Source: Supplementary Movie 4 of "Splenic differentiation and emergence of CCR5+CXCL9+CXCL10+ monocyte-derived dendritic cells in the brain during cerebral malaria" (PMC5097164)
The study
The authors infect mice with Plasmodium berghei ANKA, a model of cerebral malaria, and study monocyte-derived dendritic cells (MO-DCs) and the chemokine receptor CCR5.

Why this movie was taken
It is one of a set of six comparing transferred cells with and without CCR5. According to the caption, MO-DC-enriched CD11b+CD11c+ cells from spleens of infected CCR5-/- mice (5 days post infection) were labelled with CFSE (green) and injected intravenously, one million per mouse, into an infected wild-type mouse. The captions of Movies 3 to 6 are identical although the paper used several donor and recipient combinations, so the genotypes are not fully certain. Anti-CD31 antibody coupled to PE (red) marks blood vessel endothelium. The brain of the anaesthetised mouse was filmed by intravital confocal microscopy (20x objective) through a cranial window over the parietal cortex, dura intact. Single panel. The caption gives imaging as 15-30 min after transfer; the printed clock appears to run from about 1 to 15 min. No scale bar is visible.

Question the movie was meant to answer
Are green-labelled transferred cells seen in the imaged brain field, how many, where relative to the red vessels, and do they move?

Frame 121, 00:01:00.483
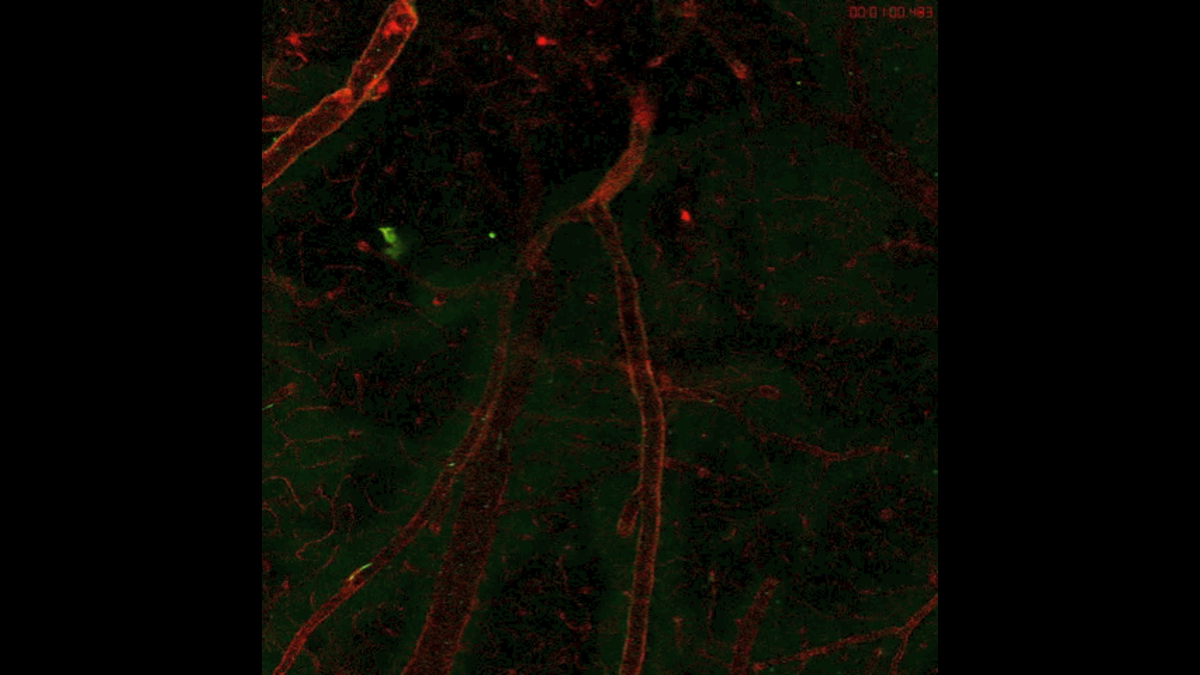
This is the vascular bed at the surface of the parietal cortex in a mouse with *Plasmodium berghei* ANKA infection. Endothelial cells carry CD31, so anti-CD31-PE outlines the larger vessels as paired walls around darker lumens, with one vessel forking into two long branches and finer, capillary-like segments between them. This endothelium normally keeps leukocytes in the blood. In cerebral malaria, it is known from other work to become activated, displaying adhesion molecules and chemokines, including CCR5 ligands, that help leukocytes arrest. The experiment asks whether transferred MO-DC-enriched cells, reportedly lacking CCR5, still reach and stay in these vessels.

At this moment very few candidates are present. One compact, round CFSE-bright body, the most cell-like, lies in the area between large vessels; it could be in an unresolved capillary, in tissue or in the meninges. A larger, irregular, hazy body nearby is less convincing as a single cell and may be autofluorescent or phagocytic material. A thin streak along one branch could be a cell stretched against the wall, one smeared by flow during scanning, or wall-associated autofluorescence. A single frame cannot show arrest, crawling or extravasation; persistence in later frames will help separate resident signal from passing cells.

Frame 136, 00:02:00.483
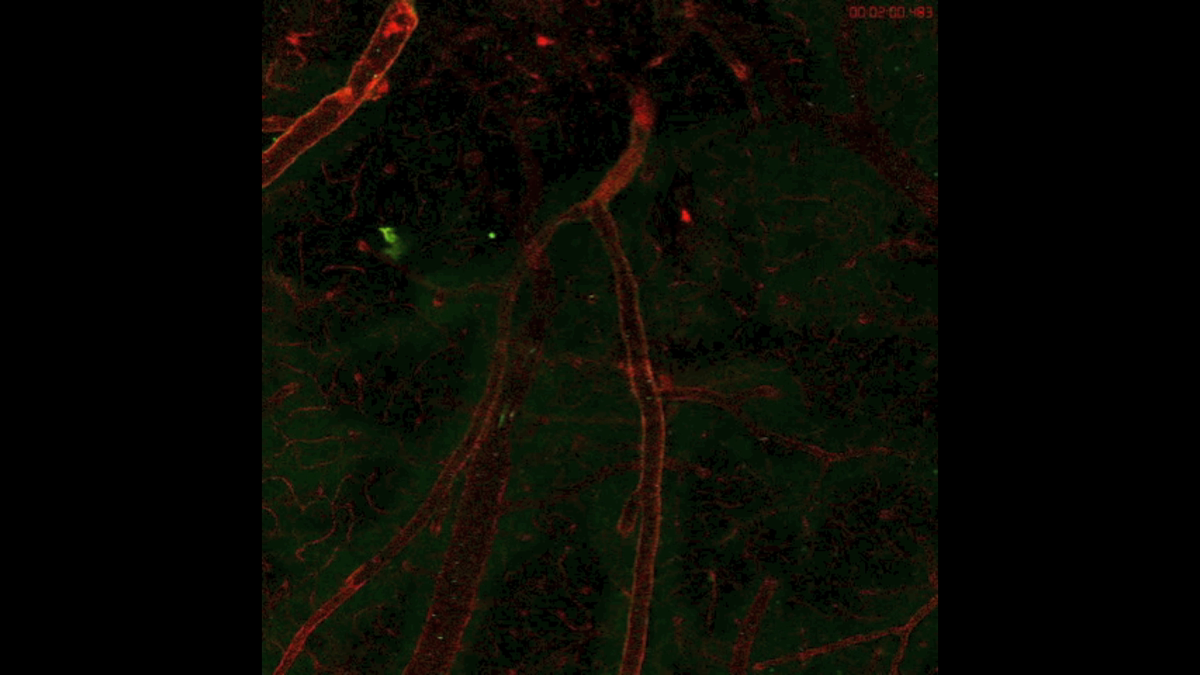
The blood appears to be carrying labelled material past the endothelium without holding it. The CFSE streak along the narrower branch has gone, which argues against the fixed wall autofluorescence I had allowed for, and fits a cell that was passing or only briefly attached. Within the wide neighbouring vessel, a pair of short, faint streaks now lies roughly along the vessel axis, close to where a weaker streak was visible a minute ago. These are probably cells or fragments drawn out by flow during the scan; one minute between frames is too long to tell rolling from new arrivals, and a slight focus shift could also contribute.

The compact round body and the hazy irregular one have not moved. Blood flow would have cleared a free cell, so the round body is held somewhere: lodged in a capillary, adherent, or outside the vessels. Nothing yet shows crawling or extravasation.

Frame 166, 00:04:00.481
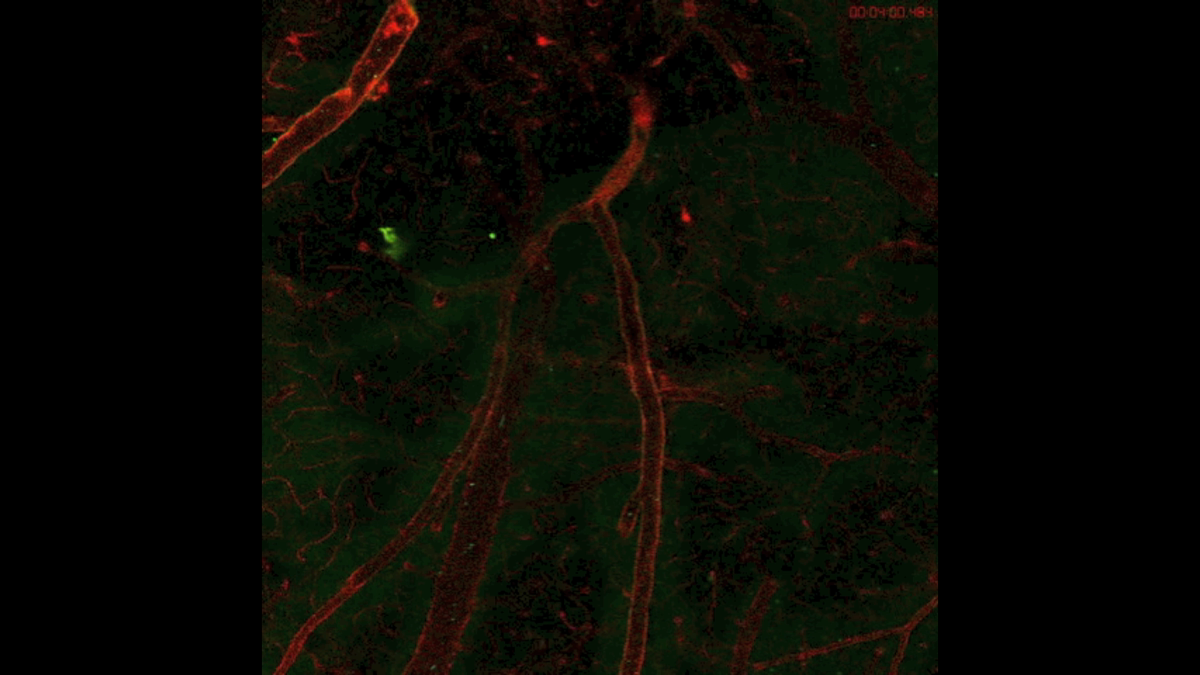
The vessels are still carrying labelled material through without visibly building up attached cells, but some of it keeps to the same tracks. At 3 min a two-part CFSE streak lies along the wall of the narrower branch, exactly where one lay at 1 min and was missing at 2 min, while another lies at the wide vessel's edge nearer the fork. By 4 min both have gone and a faint streak is again in the wide lumen, almost where the brighter one lay at 2 min. Repeated near-wall passage would do this; so could a fixed source moving in and out of focus, so wall autofluorescence is not ruled out for the branch streak. In pial vessels of mice with this infection, rolling monocytes move at about 5-30 µm per second (PMC4102563), so a rolling cell would travel far between samples.

The round CFSE-bright body has kept its place and shape for three minutes. Freely patrolling monocytes elsewhere crawl at about 10 µm per minute, though in inflamed vessels some barely move (PMC8485030), so this body is not patrolling freely. It is probably a lodged, firmly arrested or dying cell. The hazy body is equally fixed, consistent with autofluorescent or engulfed material. So far, retention looks sparse; this recipient alone cannot attribute that to missing CCR5.

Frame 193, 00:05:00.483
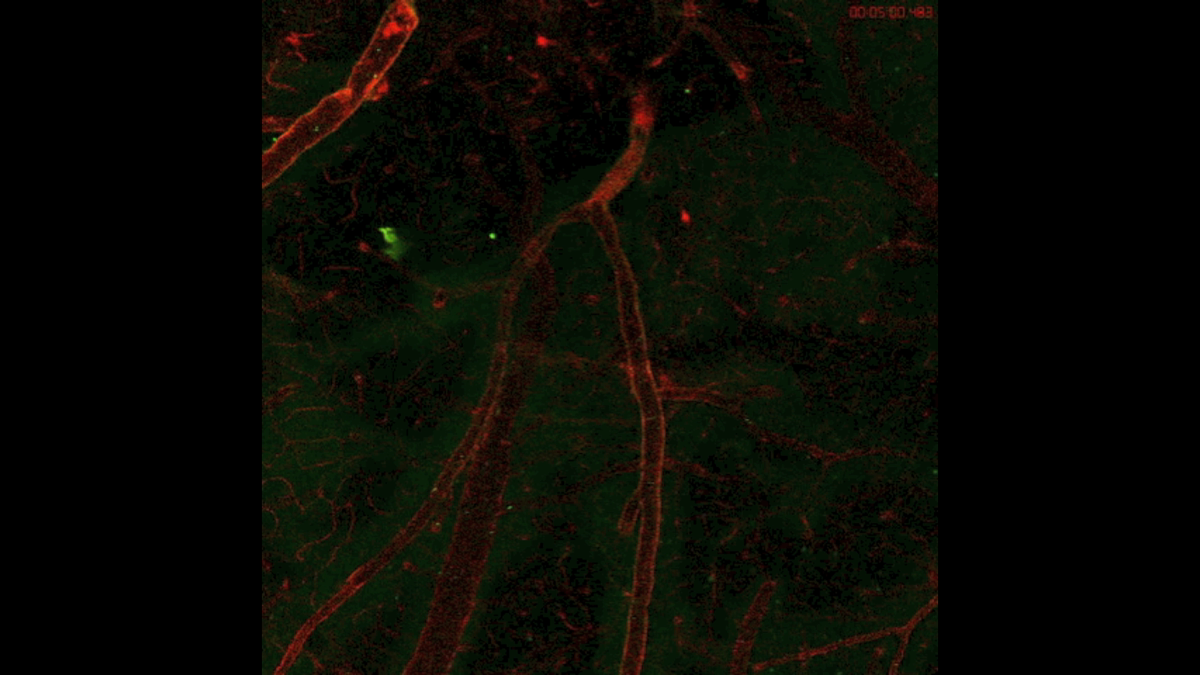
Labelled material is still passing through, with one possible new stop. A small CFSE-positive speck, absent a minute ago, now lies several body widths to the side of the forking vessel's trunk, outside its visible walls. It is smaller and dimmer than the round body, so it could be a cell partly out of focus in a capillary, or a fragment. One time point cannot tell a lodged cell from one caught in passing, and its position alone does not mean it crossed the endothelium.

The flecks in the wide lumen have cleared, leaving one at that vessel's edge and a few tiny ones near the narrower branch, so brief transit still fits better than accumulation on the wall.

The round body has now stayed put for four minutes, strengthening the case for firm retention or a dead cell. Three tiny specks at the edge and within the outline of the strongly CD31-labelled vessel have also kept their places since the first minute. They may be adherent fragments, debris or autofluorescent material; their fixed positions do not fit free flow.

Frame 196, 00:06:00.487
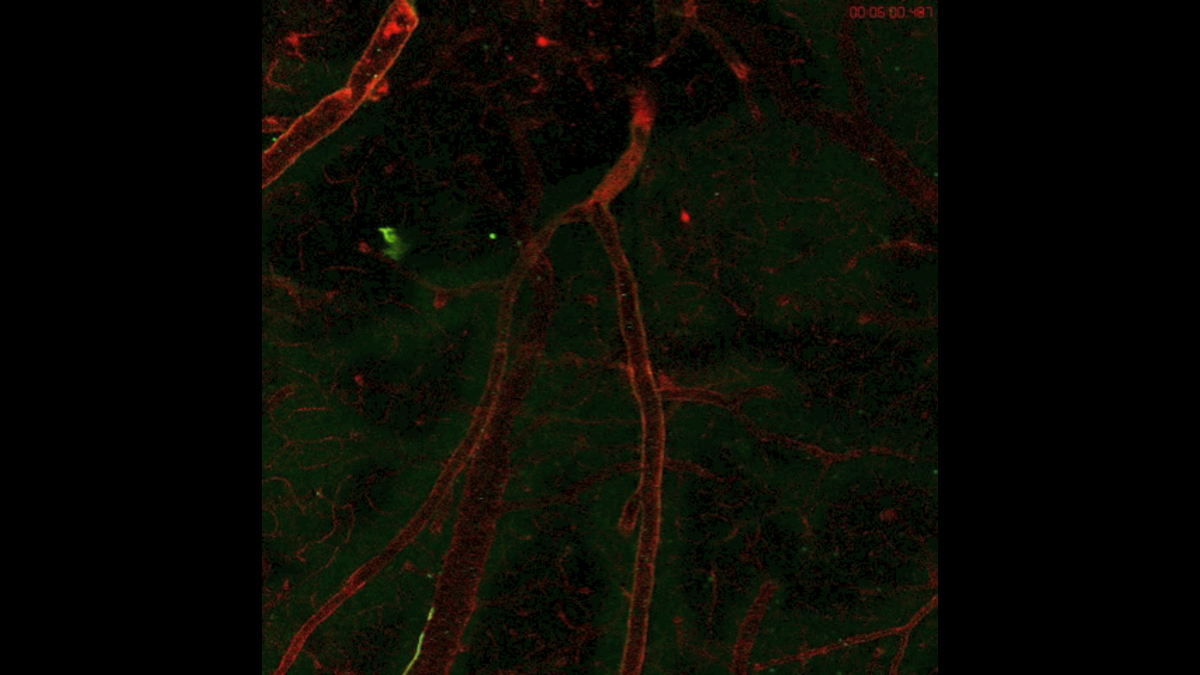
Transferred material is now running along the margin of the wide vessel. A thin CFSE-bright streak, absent a minute ago, follows its edge at the lower end and continues out of view. It is roughly ten times longer than the round body, so a single stretched cell is unlikely. More probably a cell near the wall moved with the advancing scan and was drawn out, as slow near-wall flow or rolling could do. A string of cells, or a cell in a fine vessel alongside, is also possible. The tiny dashes in the large lumens may be faster cells caught in only a line or two, though some could be noise.

The speck beside the forking vessel's trunk has gone, so it was not a lasting stop. The round body has held for five minutes. The hazy one is also in place but has slowly brightened since the start while the general background has barely changed, as a slight focus drift could do. Labelled material still reaches these vessels with little visible retention.

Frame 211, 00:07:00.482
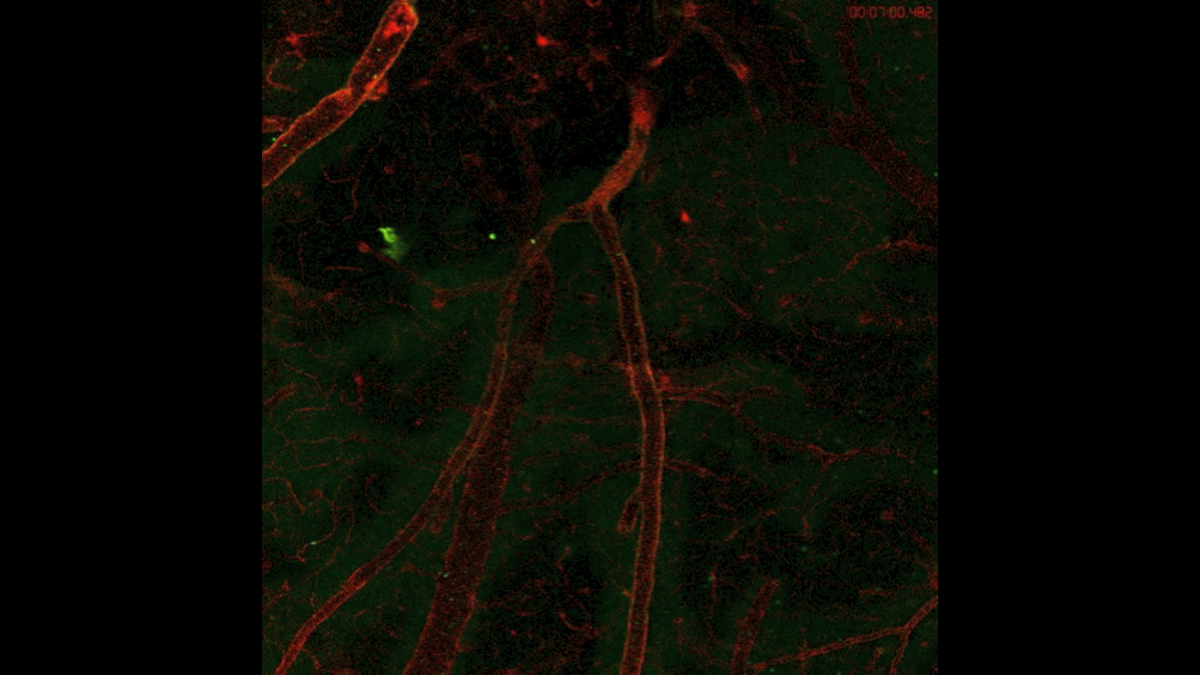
The material along the margin of the wide vessel did not stay: the long CFSE streak has gone within a minute. That argues against a string of firmly arrested cells and favours one or more cells moving slowly near the wall, or through a fine vessel alongside. A small pair of specks now lies at the same margin, a little upstream or downstream of the streak's former end. The flow direction is not visible, so they cannot be linked to it.

Two other small signals are new. A compact speck sits where the left branch of the fork crosses the upper end of the wide vessel, so it could belong to either. It is smaller than the round body and could be a cell briefly slowed there or a fragment. A short dash lies by a fine CD31-labelled segment, perhaps a cell squeezing through a capillary.

The round body has now held for six minutes without changing shape, and the tiny speck at the strongly labelled vessel's edge also persists. Lasting retention therefore remains rare, and extravasation is not seen.

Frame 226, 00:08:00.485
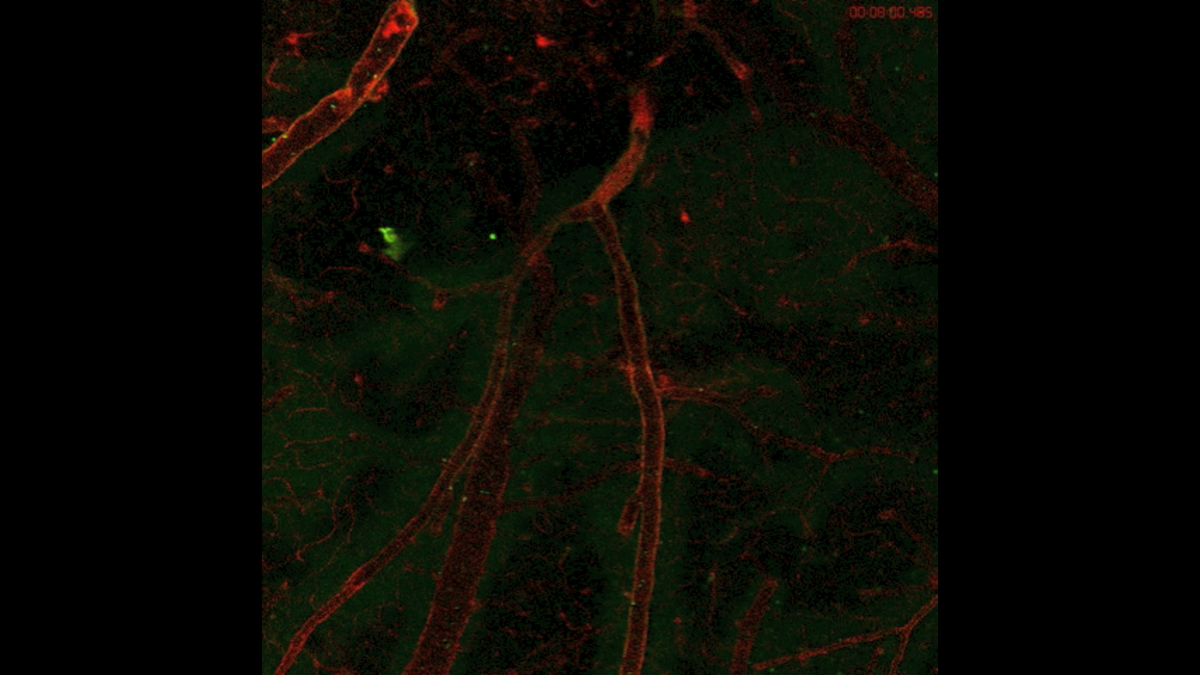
Labelled material continues to pass the endothelium rather than settle on it: all three of the last minute's new signals have cleared. The speck where the left branch crosses the wide vessel, the pair at the wide vessel's margin and the dash by the fine segment were therefore held for less than about a minute, if at all.

Fresh CFSE-positive specks have taken their place. A small group lies where the narrower branch runs alongside the wide vessel, including a short dash across the wide lumen, and others appear on the right branch and within the strongly CD31-labelled vessel. They are probably circulating cells or fragments caught in passing. Several lie near walls, where slower flow or brief adhesion could make them easier to catch, but one time point cannot show binding.

The round body has now held for seven minutes, and the hazy body and the tiny speck at the strongly labelled vessel's edge also remain. Persistent retention is still rare, with no visible crawling or extravasation.

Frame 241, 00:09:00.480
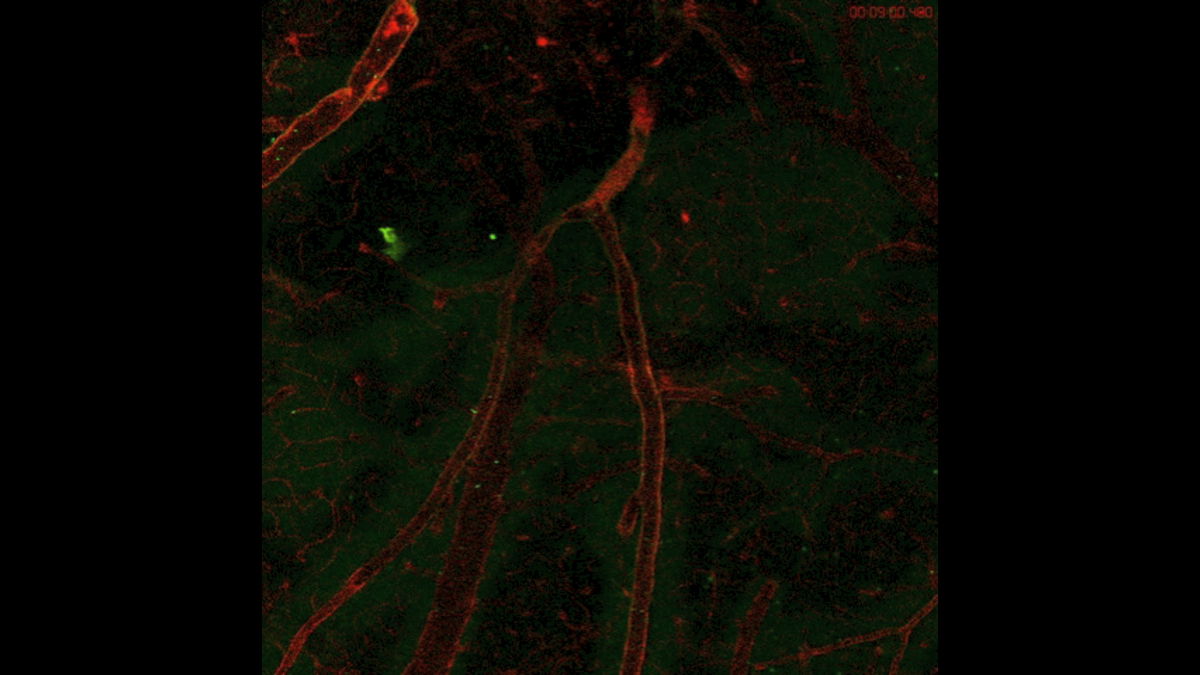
Labelled cells or fragments are still flowing through these vessels without settling. The group of CFSE-positive specks where the narrower branch runs alongside the wide vessel has cleared within the minute, as have those on the right branch. Two short dashes now lie in the wide vessel's lumen. They lie across rather than along its axis, which fits fast objects caught in only a few scan lines. A brighter speck at the outer wall of the narrower branch could be a cell slowed or briefly bound there, and a small dash near fine capillaries to its left may be one in transit. New specks also lie within the strongly CD31-labelled vessel, consistent with passage through that vessel too.

The round body has now held for eight minutes, alongside the hazy body and the speck at the strongly labelled vessel's edge. A few faint specks away from the large vessels also keep their places, though these may be autofluorescence or debris. A slight focus shift could hide dim cells, but wall accumulation and extravasation remain unseen.

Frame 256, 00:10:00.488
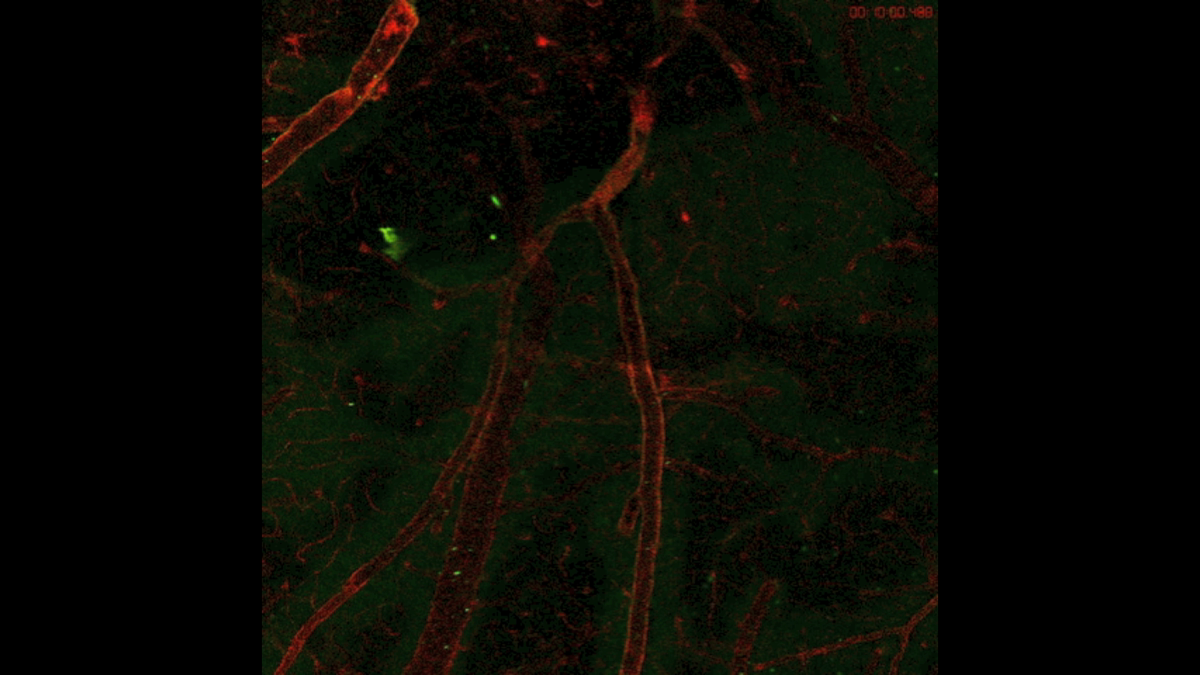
A second bright, cell-like CFSE-positive body has appeared, the strongest new candidate so far for a transferred cell. It lies a few body lengths from the round body and was absent a minute ago. It sits inside a faintly CD31-labelled vessel, one of two that converge on the upper end of the wide vessel, and is elongated along that vessel's axis. The vessel is several times wider than the body, so it is not squeezed into a capillary; more likely it was drawn out by moving slowly during the scan, or is flattened on the wall. The converging side vessels and weakly labelled wall suggest that the wide vessel is a venule, in which case this cell would be heading toward it. The round body has held its place for nine minutes, so the newcomer is not that cell relocated. Whether it stays will tell arrest from transit.

The speck at the narrower branch's outer wall and the two dashes in the wide lumen have cleared. Fresh specks now lie farther down that lumen, and a short streak lies in the faint vessel on the far side of the fork, consistent with continued passage. Extravasation is not seen.

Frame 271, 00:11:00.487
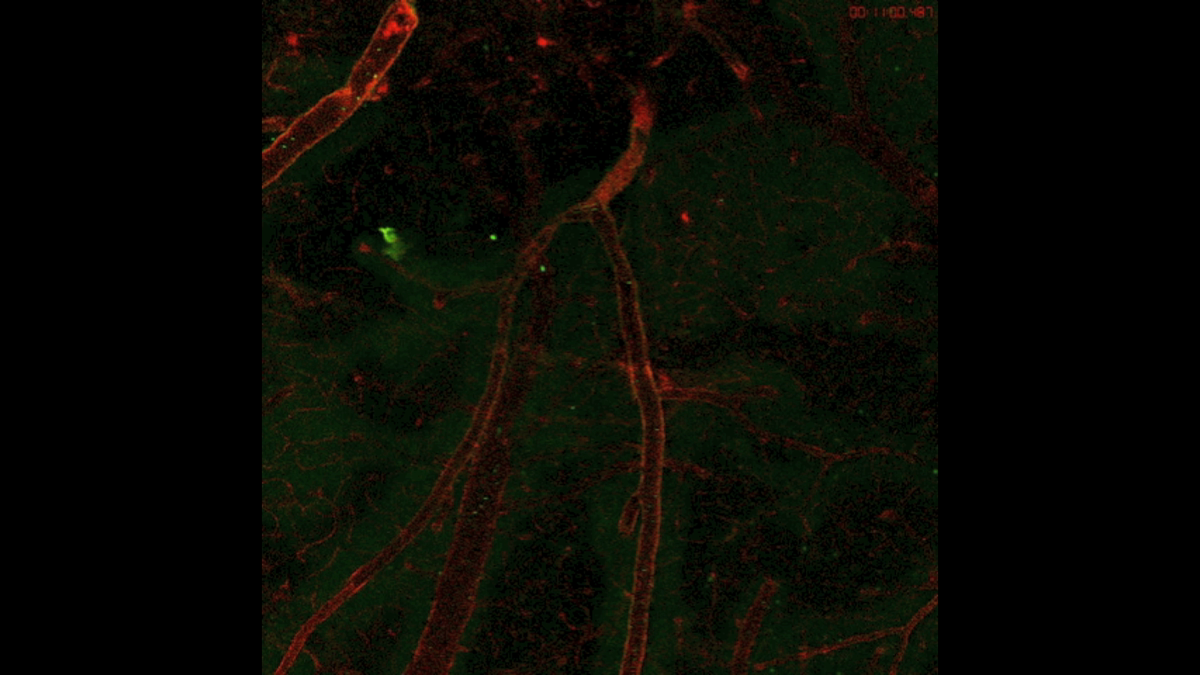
The second cell-like body was not retained: the elongated CFSE-positive body has gone within a minute, while the round body close by has held for ten. It was therefore probably a cell moving through the faint side vessel that feeds or drains the wide one, or held there only briefly. A small focus shift could contribute, because diffuse tissue signal has just appeared around the hazy body and the fine side vessel there is clearer.

A compact, dimmer speck now lies at the upper end of the wide vessel, just past where the left branch crosses it and farther along the route from that side vessel. It could be the same cell, another one slowed there or a fragment; its smaller size and the minute's gap prevent linking them. The specks lower in the wide lumen have cleared, and fainter dashes now lie farther up it and across the right branch. Among several specks in the strongly CD31-labelled vessel, one on the wall is where it was at 10 min, a possible small adherent cell or fragment; the other new ones fit continued passage.

The round body remains the only cell-sized compact body that has stayed, with no visible crawling or extravasation.

